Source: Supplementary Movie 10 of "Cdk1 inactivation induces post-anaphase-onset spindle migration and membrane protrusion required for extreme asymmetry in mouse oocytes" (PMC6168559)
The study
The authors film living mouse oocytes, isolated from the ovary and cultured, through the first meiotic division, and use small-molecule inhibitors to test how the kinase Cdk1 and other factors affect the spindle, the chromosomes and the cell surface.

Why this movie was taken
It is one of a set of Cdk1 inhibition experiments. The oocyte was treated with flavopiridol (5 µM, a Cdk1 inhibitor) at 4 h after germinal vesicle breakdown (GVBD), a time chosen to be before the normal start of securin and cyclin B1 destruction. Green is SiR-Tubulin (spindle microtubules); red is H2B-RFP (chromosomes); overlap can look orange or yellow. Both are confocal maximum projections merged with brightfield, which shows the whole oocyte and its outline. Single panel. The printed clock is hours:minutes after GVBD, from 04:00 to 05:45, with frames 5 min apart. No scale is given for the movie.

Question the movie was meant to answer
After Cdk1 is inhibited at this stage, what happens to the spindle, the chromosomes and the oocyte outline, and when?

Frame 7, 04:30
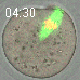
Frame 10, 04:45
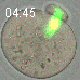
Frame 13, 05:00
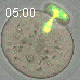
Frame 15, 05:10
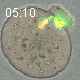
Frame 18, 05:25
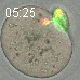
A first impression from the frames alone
Unresolved bridge chromatin becomes two similar masses within about 20 minutes, after extrusion has begun. Seen: one compact mass at 04:45 becomes a rod crossing the neck at 04:55, a dumbbell with a thin connection at 05:00, and two masses of similar projected area by 05:10. The cap is already formed when the chromatin is still single. Known: at this stage securin is probably still present and should restrain separase. Inference: either intact bivalents are sorted into two groups, or cohesion is lost or chromatin is torn despite early Cdk1 inhibition (Cdk1 also restrains separase directly, so its inhibition could relieve one brake). Near-equal partition by an apparently disordered process is not obviously expected, though projected area is a poor measure of chromosome number.

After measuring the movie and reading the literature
Trapped egg chromosomes later split into two clumps
In one mouse egg whose kinase Cdk1 was blocked early in the first division, chromosomes that showed no normal separation were drawn through the neck of the forming polar body and ended as one clump on each side, although the paper says only that they became trapped; why they parted is untested.

In a normal first meiotic division separase cuts the cohesin holding homologues together, two sets of chromosomes part, and the polar body forms around one set. Here Cdk1 was blocked at 4 h, when securin, separase's inhibitor, should be abundant. The paper says chromosomes did not segregate and became trapped in the furrow.

What cannot be answered comes first. No movie here shows whether homologues separated, and no test of separase was done. All that follows about cause is inference.

What is seen, in one oocyte, supports the first reader's sequence. The cap grows while chromatin is one compact mass. Between 04:50 and 04:55 the mass stretches from 16 to 24 pixels through the neck; at 05:00 it is a dumbbell with a continuous bridge; in all nine frames from 05:05 the neck carries no red above spindle background, only a green thread. The masses cover 49 and 52 pixels at 05:10. 'Similar' is loose: red is clipped and the polar body's share runs from 0.39 to 0.57.

This is not how anaphase looks in the two comparison movies, where two plates with a gap appear within one frame of the cap. Chromatin did enter both sides of the neck in three of three other movies with early or proteolysis-blocked inhibition, including the two given APCIN or MG132. So spreading does not need securin destruction.

The emptying of the neck is a different matter, and the count goes against a simple reading. It happened in two of two flavopiridol-alone early oocytes, one of them about 65:35, but in neither oocyte with proteolysis blocked: Movie 12 keeps a chromatin link to its end and Movie 11 keeps chromatin in the neck for over three hours. Either unresolved chromosomes happened to be pulled clear in the first pair, or some cohesion was released there. I favour the first (60%) because securin alone can restrain separase freed from Cdk1 inhibition, polar bodies can form around uncut bivalents, and chromatin without a furrow falls back into one clump (Supp Fig 8a). Late partial separase release stays at about 22%, tearing at 13%.

The figure of this experiment stops at 05:00; a related supplementary figure shows two masses without comment. The useful point is modest: in this oocyte trapping was transient. Near-equal division did not repeat, and mechanism is open.

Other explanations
1. Partial separase release: loss of Cdk1 with incomplete securin control, or some proteolysis after the drug, dissolves some chiasmata late. About 22%, raised because of the 2 of 2 versus 0 of 2 split above. Against: a Cdk1-insensitive separase keeps a normal activity profile while securin is present (PMC12017502); no plate separation seen; Movie 19 is unequal.
2. Chromatin torn or cut by the closing furrow. About 13%. For: thin bridge at 05:00, red stub on the cap mass, lower total area later. Against: the bridge clears in about 5 min and both masses round up. Not resolvable at this scale.
3. Projection, overlap or display artefact. About 5%. Against: split holds in 9 frames at three thresholds while the polar body tumbles. It does weaken 'equal', which rests on clipped area.

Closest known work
Nearest: PMC8629431 (opened): separase-null oocytes given catalytically dead separase extrude a polar body (124/224) without resolving chiasmata, giving cells with bivalents. Same: polar body without cohesin cleavage. Differs: genetic, no Cdk1 inhibitor, and I did not find the moment of partition filmed. What is left as new here: the time course, in one oocyte, of trapped chromatin clearing the neck after early Cdk1 inhibition.
PMC6168559 (source, opened): same experiment; reports trapping, not the later partition.
PMC12017502 (opened): securin or cyclin B1-Cdk1 alone suffices to restrain separase in meiosis I; no drug, no trapping.
PMC13192740 (opened, preprint): excess cohesion in juvenile mouse oocytes gives lagging and nondisjunction; natural anaphase.
PMC4418673, PMC8280194: abstracts only, not opened.

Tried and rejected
Integrated H2B as a DNA measure: rejected, red is clipped. Green bleed-through as cause of the rod: rejected. Visible chromatin bridge after 05:05: not found in 9 of 9 frames, while the same trace finds it at 05:00 and in Movie 12. The trace is weaker in Movie 19: it reports gaps at 00:35-00:45 where the picture still looks continuous, so only frames from 00:50 on, where the neck looks green by eye, are used. Equal partition as a rule: rejected, 0 of 3. Ordinary anaphase: judged unlikely from Movies 7 and 9. Seven of ten literature searches returned no direct filming of this; absence from print is not claimed.

